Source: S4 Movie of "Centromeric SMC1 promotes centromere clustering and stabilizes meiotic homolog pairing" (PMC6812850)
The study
The authors use a Drosophila melanogaster mutant, Mcm5A7 (a missense change in the Mcm5 gene), to study how homologous chromosomes pair and stay paired in early female meiosis. Ovarioles from adult females are dissected in oil and the germarium is filmed live.

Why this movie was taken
It shows the Mcm5A7 mutant at the 8-cell cyst stage, before meiosis starts; a companion movie shows wild type. Magenta is CID::RFP, marking centromeres. Green is Par-1::GFP (driven by the nanos promoter), marking the fusome, which is used to recognise the cyst stage and as a position reference when tracking. Single panel, spinning-disc confocal, 100x objective; each frame is described as a projection of a 12-slice stack (0.5 µm per slice). One frame every 10 s, about 8 min at 25 °C; the printed clock (min:s) runs from 00:00 to 08:10. No scale bar is visible in the frames. Nuclei are not outlined, and neighbouring cells may also be in view.

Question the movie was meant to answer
How do the centromeres in the nuclei of a mutant 8-cell cyst behave over several minutes, to be compared with wild type?

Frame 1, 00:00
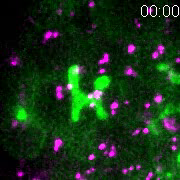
The germline cyst at the centre is a set of sister cells that stay connected because their divisions end in incomplete cytokinesis. A branched, membrane-rich fusome runs through the ring canals joining them, and Par-1::GFP marks it here as two elongated arms joined by a bridge, with a rounded lobe alongside. That branching fits the stated 8-cell stage, although the cells cannot be counted without outlines.

Each diploid nucleus carries four pairs of homologues, so up to eight centromeres, marked by CID::RFP. Around the fusome, CID appears as single foci and small groups of two or three, and the larger foci may be several centromeres paired or lying too close to resolve. No metaphase-like plate is evident, so these nuclei are probably in interphase. Foci overlapping the fusome probably lie above or below it in the projection, since centromeres are inside nuclei and the fusome is cytoplasmic. More distant foci may belong to other cysts or somatic cells.

In wild-type 8-cell cysts, other work shows that microtubules and dynein, acting through the nuclear envelope, move chromosomes and rotate nuclei, which helps homologous centromeres pair. The movie asks how centromeres move and associate in Mcm5A7. This single frame gives their starting arrangement, not their motion or homologue identity.

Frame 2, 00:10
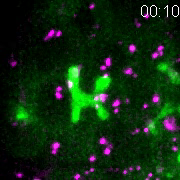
Centromeres in this mutant cyst are already moving within 10 s, and neighbouring foci travel together. The three CID foci over the fusome bridge shift as a set toward the outer side of the shorter arm, keeping roughly the same spacing. The three above the rounded lobe move together toward it, so one now overlaps its edge. The fusome itself barely shifts, and the pair beside the long arm stays almost in place, so drift of the whole germarium cannot explain these different directions.

Foci moving together suggest that each set shares a nucleus that is rotating or being displaced, rather than each chromosome wandering alone. The microtubule–dynein system described in wild type could drive this, so Mcm5A7 probably does not abolish such movement, but two time points cannot show whether its speed or persistence is normal. Without a nuclear outline, rotation and displacement cannot be told apart. No clear lasting joining or separation of centromeres is evident yet.

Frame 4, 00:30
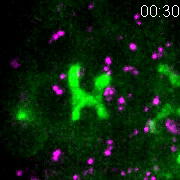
Centromeres in this mutant cyst keep moving, and some groups now change orientation, which favours nuclear rotation more than displacement alone. The pair beside the long fusome arm turns from lengthwise to oblique while staying near its starting place. In a trio on the far side of the cyst, one outer CID focus swings around the other at nearly constant separation, mostly in the last 10 s. The middle focus barely follows, so rotation out of the imaging plane or independent chromosome movement remains possible.

The set over the bridge and the neighbouring pair shift away from the fusome, while a focus on the long arm also slides clear, fastest in the first 10 s. The fusome itself barely moves, supporting the idea that these foci only overlapped it in projection. Probably microtubule–dynein forces still reach these nuclei.

The bridge set looks more compact, while another group resolves into three foci. Both could reflect a changing viewing angle, so neither establishes centromere pairing or separation.

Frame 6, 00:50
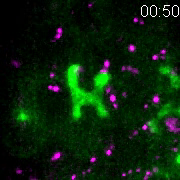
Nuclei in this mutant cyst are probably still turning, now visibly in different senses. The CID pair beside the long fusome arm continues its swing from oblique to nearly crosswise, and the single focus next to it retreats steadily from the fusome, covering more ground than the pair. If all three share a nucleus, turning plus displacement would explain the unequal paths, although independent chromosome movement could too. Other groups around the cyst rotate, some in the opposite sense, while the fusome stays nearly still. Tissue drift therefore cannot account for this; nucleus-by-nucleus forces, such as microtubule–dynein pulling, could.

The compact group beside the bridge opens into a line within 10 s, then loses much of its signal. Its compactness was transient, so it was probably a projected overlap rather than stable pairing. The neighbouring pair, which had been moving away, comes back toward the fusome, so movement here is not steadily directed. Large foci elsewhere stay single and shift little, so not all centromeres are equally mobile.

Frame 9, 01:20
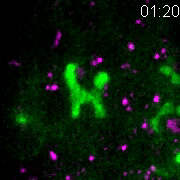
Centromere movement in this mutant cyst comes in bursts. The CID pair that had come back toward the fusome bridge holds still for about 10 s, then moves outward by more than a fusome arm's width in the next 20 s. The pair keeps its spacing and a small third focus goes with it, so these three probably share a nucleus. The dim foci at the base of the rounded lobe stay behind, so they probably belong to another nucleus or another part of the same one.

A bright single focus well beyond the short arm also starts to move. It runs sideways and then curves back toward the fusome, covering nearly two arm widths in 30 s, the longest path among the groups followed here.

The group above the lobe combines turning with displacement: its two main foci swing from nearly lengthwise to oblique while leaving the lobe's edge. The pair beside the long arm has almost stopped turning, and its single neighbour has stopped retreating. The fusome drifts only slightly, so forces probably act on each nucleus intermittently, as transient microtubule–dynein pulling could. No lasting pairing or separation is evident.

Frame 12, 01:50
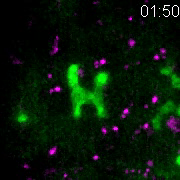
Centromeres on the short-arm side of this mutant cyst make another brief burst, now with two groups moving in opposite directions. The CID pair that had moved outward travels along the cyst for about 10 s and its tilt reverses, then it nearly stops. Over the same 10 s, a second focus appears beside the single focus beyond it. These two then move together toward the short arm, fast at first and slower afterwards, at nearly constant spacing. They probably share one nucleus and the other pair another, each turning or being displaced separately, as intermittent microtubule–dynein pulling could do. The second focus may have rotated into the imaged depth or been hidden behind its neighbour, so its appearance does not show that paired centromeres separated.

A large elongated focus on the far side of the cyst also reverses its tilt without splitting, consistent with several centromeres turning as a unit. The trio far from the lobe barely moves, and the fusome shifts only slightly. Activity therefore still differs between nuclei, with no lasting change in pairing evident.

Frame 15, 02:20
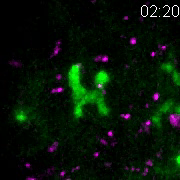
Nuclei on the short-arm side of this mutant cyst are probably turning more than travelling. The CID pair that had nearly stopped swings from oblique to crosswise over the 30 s without separating. The two foci beyond it stop approaching the short arm and bend back from it, swinging from crosswise to oblique at nearly constant spacing. Their new path continues the curve of their earlier run in the same sense, so this is probably not a reversed force: centromeres carried around one side of a turning nucleus first approach the fusome and then recede from it. Steady microtubule–dynein pulling could do this.

The single focus beside the long arm hardly moves for about 20 s, then jumps back toward the fusome in the last 10 s, farther than the fusome or the neighbouring pair shifts. It may belong to a different nucleus from the pair or lie on a faster-moving part of the same one.

At the base of the lobe, a dim focus brightens and slides across the fusome, with a weaker one behind it, probably rotating into the imaged depth. No lasting centromere pairing or separation is evident.

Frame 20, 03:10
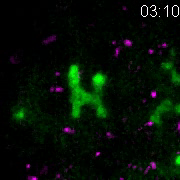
Two nuclei at opposite ends of the long arm begin broad rotations, and the lobe-side group moves in a burst. Beyond the far end of the long arm, an elongated CID group turns from oblique to crosswise while it sweeps along a curve toward the fusome, covering about a quarter-turn between 02:30 and 03:00, fastest in the last 10 s. Beyond the lobe-side end, another elongated group also flattens from steep to nearly crosswise and slides outward from 02:40. Position and tilt change together in both, as expected if centromeres ride around with a turning nucleus.

The group above the lobe swings from crosswise to lengthwise while moving away from the lobe in the first 20 s, then slows. The pair beside the long arm barely moves and the fusome shifts little, so transient microtubule–dynein pulling on individual nuclei remains a good explanation.

The crosswise pair beside the short arm merges into one focus by 02:40 and is gone by 03:00. The foci at the lobe's base also disappear. Neighbouring foci stay bright, so bleaching alone is unlikely; these centromeres probably rotated into line, then left the imaged depth. The brief merger therefore does not show pairing, which needs tracking in three dimensions.

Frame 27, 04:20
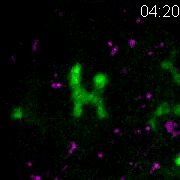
Nuclei in this mutant cyst rotate in a sustained way as well as in bursts. The elongated CID group beyond the long arm's far end keeps turning in one sense, from crosswise through lengthwise to the opposite tilt, more than a right angle over the 70 s. It moves nearly two fusome-arm widths outward at the same time. This is not a reversal of its earlier approach to the fusome: the two movements are successive parts of one curved path, now going round the side of the nucleus and away. The group opens into two foci by 03:40 but stays together, as expected if a shared nucleus carries it; persistent microtubule–dynein pulling is a plausible driver.

The elongated group beyond the long arm's lobe-side end sweeps outward about a quarter-turn by 03:30 in the opposite rotational sense, settles nearly lengthwise, then almost stops from 03:40. The pair beside the long arm stays crosswise, so activity differs between nuclei at any moment.

Beyond the short arm, one focus fades from view by 04:00, and another appears nearby by 04:10. It may be the same centromere returning to the imaged depth, but its identity is uncertain. No lasting pairing or separation can be established.

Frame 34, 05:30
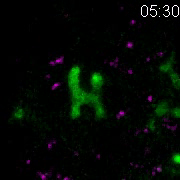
Two nuclei in this mutant cyst carry their centromeres on around large curved paths, in opposite senses. Beyond the lobe-side end of the long arm, the elongated CID group holds still until 04:40, then moves again. It can be followed frame by frame as it swings in toward the fusome, brightens, passes the arm's tip by 05:20 and lies nearly crosswise, covering more than a third of a turn in 50 s in the same sense as before its pause. Beyond the other end, the group rounds the outer side of its path and comes back by 05:30 to about where it was at 02:30, completing nearly a full circuit in three minutes. Both groups stay tangent to their paths, which fits whole-nucleus rotation better than back-and-forth displacement. The fusome is almost stationary. Microtubule–dynein pulling that pauses and then resumes in one direction could drive this.

The long-arm pair leaves its crosswise position for oblique by 05:00 without separating, so its long pause was not a permanent arrest. The group above the lobe returns toward it, dimming and spreading.

Near the short arm's tip, a compact focus present at 05:00 elongates into a close doublet by 05:20. Rotation into view and true centromere separation both remain possible.

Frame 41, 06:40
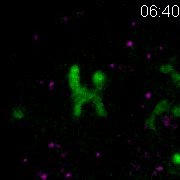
The nucleus beyond the lobe-side end of the long arm rotates strongly and completes a full turn. From 05:30 to 06:10 its elongated CID group sweeps away from the fusome and then sideways along a curved path, more than a third of a turn in 40 s, and reaches the side it occupied at 03:10. The group stays roughly tangent to its path, as expected if centromeres near one side of a nucleus are carried around it. It then dims but remains traceable and keeps going round the outer side to 06:40. Sustained microtubule–dynein pulling could drive this.

The nucleus beyond the other end of the long arm, having made its own circuit, now pauses: its group stays in place as a crosswise doublet. Rotation is therefore intermittent in each nucleus and not synchronised across the cyst.

The doublet near the short arm's tip becomes a single compact focus by 05:50 and vanishes between 06:00 and 06:10. Its earlier opening was therefore not a lasting separation, and its closing does not prove pairing.

The long-arm pair turns toward lengthwise with little travel, while the fusome stays nearly still.

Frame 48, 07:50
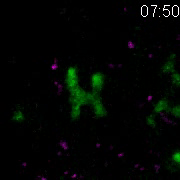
Nuclei in this mutant cyst are still moving after nearly eight minutes, so whatever drives them has not run down. Beyond the lobe-side end of the long arm, the rotating nucleus goes into a second circuit. Its CID focus moves down the outer side, is lost in the single frame at 07:20, and reappears at 07:30 farther along the same curve and nearer the fusome. It advances about an arm's width by 07:40, then slows and brightens beside a fainter companion. Its reappearance on the expected path makes it probably the same centromere group, briefly out of the imaged depth.

The group beyond the other end travels sideways toward the short-arm side and gathers from a crosswise spread into a compact cluster. The long-arm pair tilts while the single focus next to it closes in, so that by 07:10 all three lie in a short row; they then dim and open by 07:50. Intermittent microtubule–dynein pulling remains a plausible driver.

Centromeres above the lobe appear as a bright and a weaker focus at 07:30, as one focus at 07:40, then as two crosswise foci by 07:50. Such brief clustering could be overlap in projection, so it does not show stable pairing. Whether this motion is slower than normal needs wild-type tracking.

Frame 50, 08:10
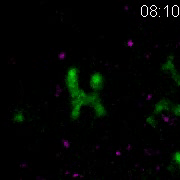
Nuclei in this mutant cyst keep turning to the end of the recording. Beyond the lobe-side end of the long arm, the bright CID focus and its companion swing sideways past the arm's tip by 08:00, become one compact focus by 08:10, and move outward. This carries the second circuit on in the same sense, making about one and two-thirds turns since 03:10, while the fusome barely shifts.

Beyond the short arm, two foci probably turn as a unit, passing from oblique through nearly crosswise to the opposite tilt at similar spacing; the first was dim, so its identity is uncertain. The centromeres above the lobe appear as three foci, then almost vanish, and the long-arm pair dims, probably by leaving the imaged depth.

Over eight minutes, Mcm5A7 nuclei therefore retain sustained rotation with pauses, probably driven by microtubules and dynein, and at least one completes more than a full turn. The merging seen here could be overlap. Whether speed, rotated volume or pairing is altered needs three-dimensional tracking against wild type.

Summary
Sister germ cells in this 8-cell cyst remain joined through ring canals containing the fusome. In wild type at this stage, nuclei go through cycles of rotation driven by dynein on microtubules that grow mainly from the fusome; force reaches the chromosomes through the nuclear envelope, and without dynein homologues fail to pair (PMC7140621). In this Mcm5A7 cyst, Par-1 shows a branched fusome that holds its shape and shifts little, while CID-marked centromeres move around it throughout.

By 00:10 neighbouring centromeres travel in sets, and by 00:50 several groups turn in different senses. Bursts follow at 01:00–01:50. From 02:30 two nuclei at opposite ends of the long arm carry their centromeres around circular paths in opposite senses. The one beyond the far end makes nearly a full circuit by 05:30, then pauses. The one beyond the lobe-side end pauses from 03:40 to 04:40, completes a turn by 06:10 and reaches about one and two-thirds turns by 08:10.

Groups keep roughly their spacing and stay tangent to their paths, so whole nuclei are probably rotating, with some displacement. Many apparent reversals are opposite sides of one circuit. Microtubule–dynein pulling is the likely driver but was not tested. CID fades overall, so bleaching probably contributes to late losses, along with rotation out of the imaged depth.

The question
The movie answers this partly. Mutant centromeres remain mobile for eight minutes, moving in groups by bursts, pauses and sustained rotation that differ between nuclei. The circuits at 02:30–05:30 and 03:10–08:10 show this best, with the long-arm pair turning from lengthwise to crosswise (00:00–00:50) and on to lengthwise by 06:30.

Mergers and openings, such as those near the short arm's tip at 05:00–05:50, were transient and could be overlap in projection, so pairing is unresolved. In wild-type 8-cell cysts most centromeres are already associated, with about 3.6 CID foci per nucleus (PMC3868581), a count this projection cannot give without nuclear outlines. A companion clip circles the lobe-side-end nucleus from 02:30 to 05:50, and a matching clip circles one wild-type nucleus. In projection the main centromere group covers about two circle diameters in 200 s in each, so no gross slowing is obvious. One nucleus per genotype, chosen for display and seen in projection, cannot show whether speed, rotated volume or pairing differs; that needs three-dimensional tracking of many.

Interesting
1. The fusome stays nearly still while nuclei turn through full circuits. Since wild-type microtubules grow mainly from it (PMC7140621), it may be the fixed base against which dynein turns nuclei. I am confident of the contrast, not the cause. Labelling nuclear envelopes, microtubules and the fusome, then cutting microtubules by laser, would test it.

2. Centromere mobility is uneven: one compact focus far beyond the lobe remains single and shifts by less than a fusome arm's width from 00:00 to 08:10, while others travel widely. It may mark a nucleus under weak or balanced force, centromeres near a rotation axis, or a somatic cell. I am fairly sure of the difference, not of its cell identity. Membrane and germline markers with three-dimensional tracking would distinguish these.

3. A broad CID patch near the neighbouring fusome keeps its outline until about 05:00, then breaks into arcs and speckles as CID dims everywhere, leaving a small focus by 08:10. It could be a centromere cluster, CID in an unusual nucleus, or autofluorescence. My confidence is low. DNA and lamin labels, plus an unlabelled control, would help.

